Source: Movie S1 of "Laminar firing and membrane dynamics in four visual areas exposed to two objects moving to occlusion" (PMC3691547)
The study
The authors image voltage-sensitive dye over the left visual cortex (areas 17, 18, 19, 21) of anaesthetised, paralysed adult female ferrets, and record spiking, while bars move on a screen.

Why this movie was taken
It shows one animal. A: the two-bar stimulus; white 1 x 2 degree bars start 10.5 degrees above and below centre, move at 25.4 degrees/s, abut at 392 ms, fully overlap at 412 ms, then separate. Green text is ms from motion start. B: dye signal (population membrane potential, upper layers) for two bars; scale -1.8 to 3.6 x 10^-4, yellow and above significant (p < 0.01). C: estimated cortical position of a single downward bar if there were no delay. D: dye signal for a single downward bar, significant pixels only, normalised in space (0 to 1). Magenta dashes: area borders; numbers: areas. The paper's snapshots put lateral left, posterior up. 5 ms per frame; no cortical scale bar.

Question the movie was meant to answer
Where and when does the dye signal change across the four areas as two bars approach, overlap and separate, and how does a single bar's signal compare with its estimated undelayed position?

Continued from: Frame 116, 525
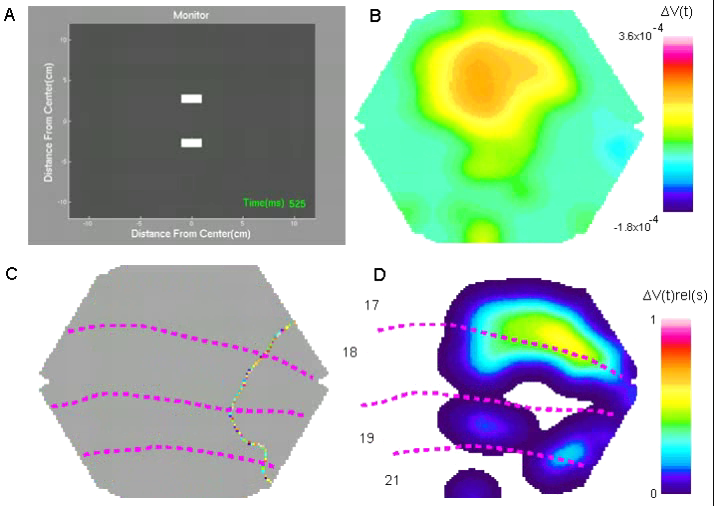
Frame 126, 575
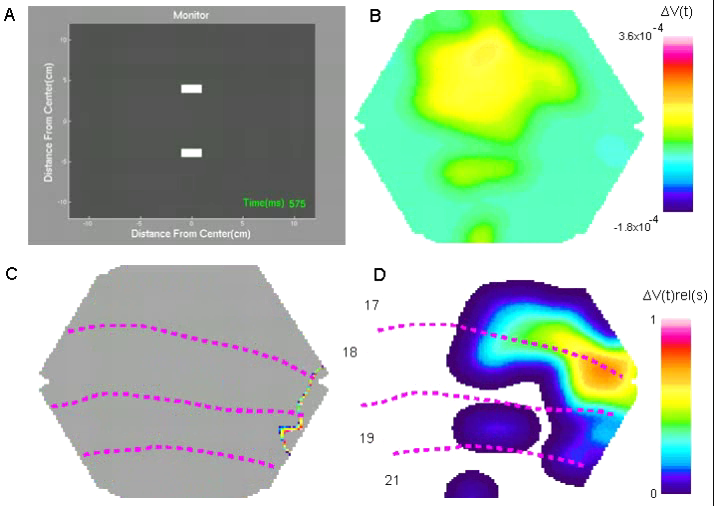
Upper-layer cells at the single bar's lower-field positions now receive the strongest drive. Along the 17/18 border the response first lengthens medially, then the medial end brightens from about 560 ms into a new maximum, mostly on the 18 side, while the old peak fades. Fresh thalamic or corticocortical input probably adds to horizontal spread. The undelayed estimate lies close by, though the imaging edge makes zero lag untestable. In 19, depolarisation shifts from the 19/21 border to the medial edge, joining 18, while the lateral remnant becomes isolated.

With two bars, now about 4.1 degrees from centre, the 17/18 response and the 19 patch rise together until about 540-550 ms, then decline and separate. Renewed input or recurrent exchange may have boosted them briefly. The 17/18 response still does not split, and medial 18 stays slightly below baseline until about 570 ms, just where the single downward bar drives its peak. The two-bar stimulus had strongly driven that cortex at 230-330 ms, as the upward bar passed, so adaptation or inhibition is plausible, but not shown.

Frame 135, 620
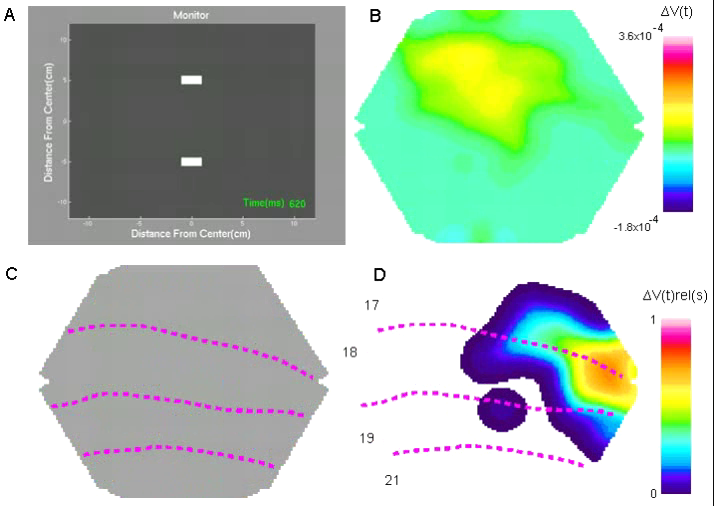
The single bar's upper-layer populations at the medial 17/18 border keep depolarising after the bar should have passed them. The peak strengthens until about 600 ms, as the undelayed estimate leaves the imaged cortex, then eases almost in place. This again suggests a lag, as expected if synaptic input arrives late and decays slowly, though the true peak may lie beyond the edge. Behind it, the lateral tail retracts and the 21 patch is lost. The lateral 19 remnant briefly rejoins 18, then shrinks toward the 18/19 border and detaches, probably as falling input brings it near threshold.

With two bars, now about 5.3 degrees from centre, the central response drops by 600 ms as 19 fades, leaving linked lobes in 17 and 18. By 620 ms both recover, spreading laterally in 17, while a faint, non-significant arm reaches medially along 17/18. This could be delayed separation toward upper- and lower-field positions, or recurrent rebound. The medial arm stays far weaker than the single bar's response, so adaptation or inhibition remains possible.

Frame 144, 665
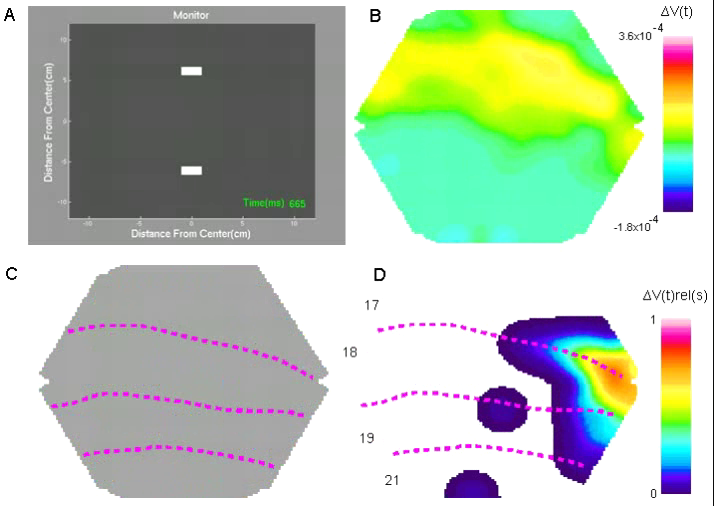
The upper-layer populations along the 17/18 border now depolarise again on both sides of centre, more than 200 ms after the bars parted on the retina. With two bars, about 6.4 degrees from centre, the medial arm strengthens from 630 ms, a focus forms medially in 17 and peaks near 650 ms, and depolarisation spreads laterally to the imaging edge. By 665 ms one band spans the border, with a slight dip between its ends. Spread toward both upper- and lower-field positions suits the departing bars. Yet the single bar's peak passed that medial part of 17 about 150 ms earlier, so conduction delay alone is unlikely; release from suppression or recurrent rebound probably contributes. Any adaptation or inhibition in 17/18 is therefore temporary at best; 19 and 21 stay mostly near baseline.

The single bar's medial peak dips until about 635 ms, then regrows in place, so its earlier easing was brief. Cells behind it lose drive as the lateral tail retracts, while weak activity reaches medial 21. The isolated 18/19 patch holds its place, and one in 21 returns by 660 ms where a patch lay until 580 ms; both probably mark small sites just above threshold rather than random noise.

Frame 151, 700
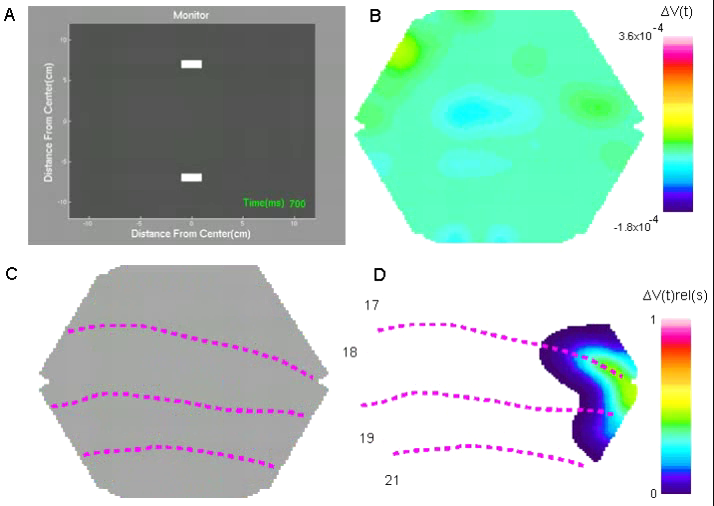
The upper-layer populations lose the bars' drive in both conditions. With two bars, now about 7.3 degrees from centre, the 17/18 band first opens a central gap by 680 ms, leaving separate lateral and medial responses, as expected if cells behind both departing bars lose input first. The medial response then breaks up and falls to non-significance, and by 700 ms only a small remnant near threshold stays at the lateral edge of 17. Both bars are still visible, but they have probably moved beyond the field represented in the imaged cortex, as the undelayed estimate did by about 600 ms; synaptic delay and slow decay would explain the later loss.

From 690 ms, central 18 and 19 show shallow lows slightly below baseline, deepest in 18. Inhibition, after-hyperpolarisation or reduced ongoing excitation are possible, as is noise.

The single bar's medial peak fades almost in place, faster after 680 ms, as its tail retracts and medial 21 drops out. The isolated 18/19 and 21 patches disappear within 10 ms of each other, as if a common drop took both below threshold.

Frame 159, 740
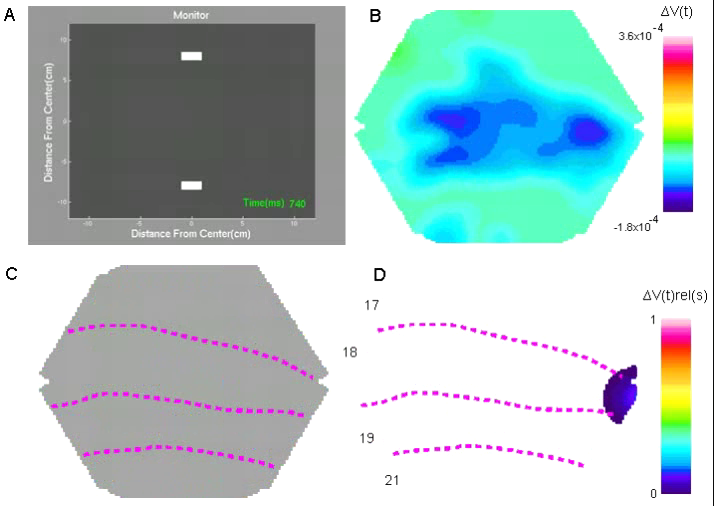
The upper-layer populations now show a broad, coordinated undershoot in the two-bar condition. The shallow low in 18 joins the one in 19 by about 715 ms, then deepens, sends a tongue into central 17, and extends through medial 18 between 725 and 735 ms. By 740 ms the deepest pockets, in 18 and beside the 18/19 border, read roughly -1.2 x 10^-4, and nearly half the imaged cortex is below -0.3. This ordered growth makes noise alone unlikely. GABAergic inhibition, after-hyperpolarisation or a synchronous loss of background excitation could produce it. The dye cannot separate these: in this method the signal is a difference from a background condition (PMC2441438), so a negative value need not lie below rest, and no significance is marked for it. The lateral 17 remnant also fades, with the bars about 8.3 degrees from centre.

The single bar's response collapses quickest until about 720 ms, disappearing from 19, then from most of 17, leaving a weak remnant in medial 18. Two-bar cortex is below baseline nearby, but any single-bar undershoot is hidden because only significant pixels are shown, so the undershoot cannot be called specific to crossing bars.

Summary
Four retinotopic areas turn moving retinal input into upper-layer membrane depolarisation, through thalamic, horizontal and corticocortical synapses. From about 100-150 ms, upper- and lower-field populations depolarised at opposite ends of the maps and their peaks then strengthened almost in place. Between the bars, central 19 and 21 became significant at about 130 ms, but central 17 and 18 only at about 175-195 ms, an order that suits feedback. From about 250 ms, cells behind the bars lost drive as the next map positions gained it. After the bars overlapped, the inputs merged into one 17/18 response that exceeded the scale at about 430-450 ms.

All four areas then fell together, fastest at about 465-495 ms, and 19 and 21 returned close to baseline. One central 17/18 response persisted to about 600 ms, with a brief regrowth at 540-550 ms, although the bars had parted at about 432 ms. Lateral and medial 17/18 responses separated only at about 630-680 ms. From 690 ms, cortex centred on 18 and 19 went below baseline. The single bar's activity instead moved medially, peaked near 600 ms at the medial 17/18 border, and had almost gone by 740 ms.

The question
The movie answers partly. For two bars, location and timing are clear: spread from 19/21 to central 17/18 (130-195 ms), paired foci (210 ms), inward movement (315-405 ms), central merging (425-460 ms), decline without splitting (490-525 ms), late separation (665-680 ms) and undershoot (740 ms).

The single bar's main peaks often trail the undelayed estimate in 17 and 18, clearly at 405-490 ms, but the lag varies: 17 briefly comes close at 355-375 ms, and 19 trails only slightly at 415-430 ms. Weak significant activity meanwhile extends ahead along the 17/18 border (210, 405 ms), as earlier single-bar work described (PMC4987378). Broad responses and cropped edges prevent one delay value. One animal, different display scales and no single-bar subthreshold data leave amplitude comparisons and occlusion-specific effects unresolved.

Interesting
First, at 500-570 ms medial 18 reads slightly below baseline with two bars but comes to carry the single bar's peak. Synaptic adaptation or lingering inhibition from the upward bar's earlier passage could explain this. The later medial response arrives about 150 ms after the single bar's peak passed the same place, too late for conduction alone. I am moderately sure of the difference, less of its cause. Varying the delay between bars, with intracellular conductance recordings, would test it.

Second, at 490-525 ms the single bar's drive in 19 fades at one position and grows at another, while the 17/18 peak slides. Area 19 may receive discrete patches of input, or its map may be discontinuous; islands and bridges are described in 18 and 19, though for azimuths beyond about 20 degrees (PMC7574738). Confidence is moderate to low, since both foci are weak. Fine retinotopic mapping and reversible silencing of 17/18 would help.

Third, the fall after 450 ms and the undershoot at 690-740 ms involve wide cortex, the latter spreading in order and deepest in 18 and at the 18/19 border. Earlier work found net inhibition matching net excitation about 125 ms later in all four areas, and after single bars too (PMC5360108). GABAergic inhibition, after-hyperpolarisation or lost background excitation could act. I am fairly sure both exceed random noise, but not of mechanism or specificity. Unthresholded single-bar maps, longer recordings, repeats across animals and whole-cell recording would separate these.

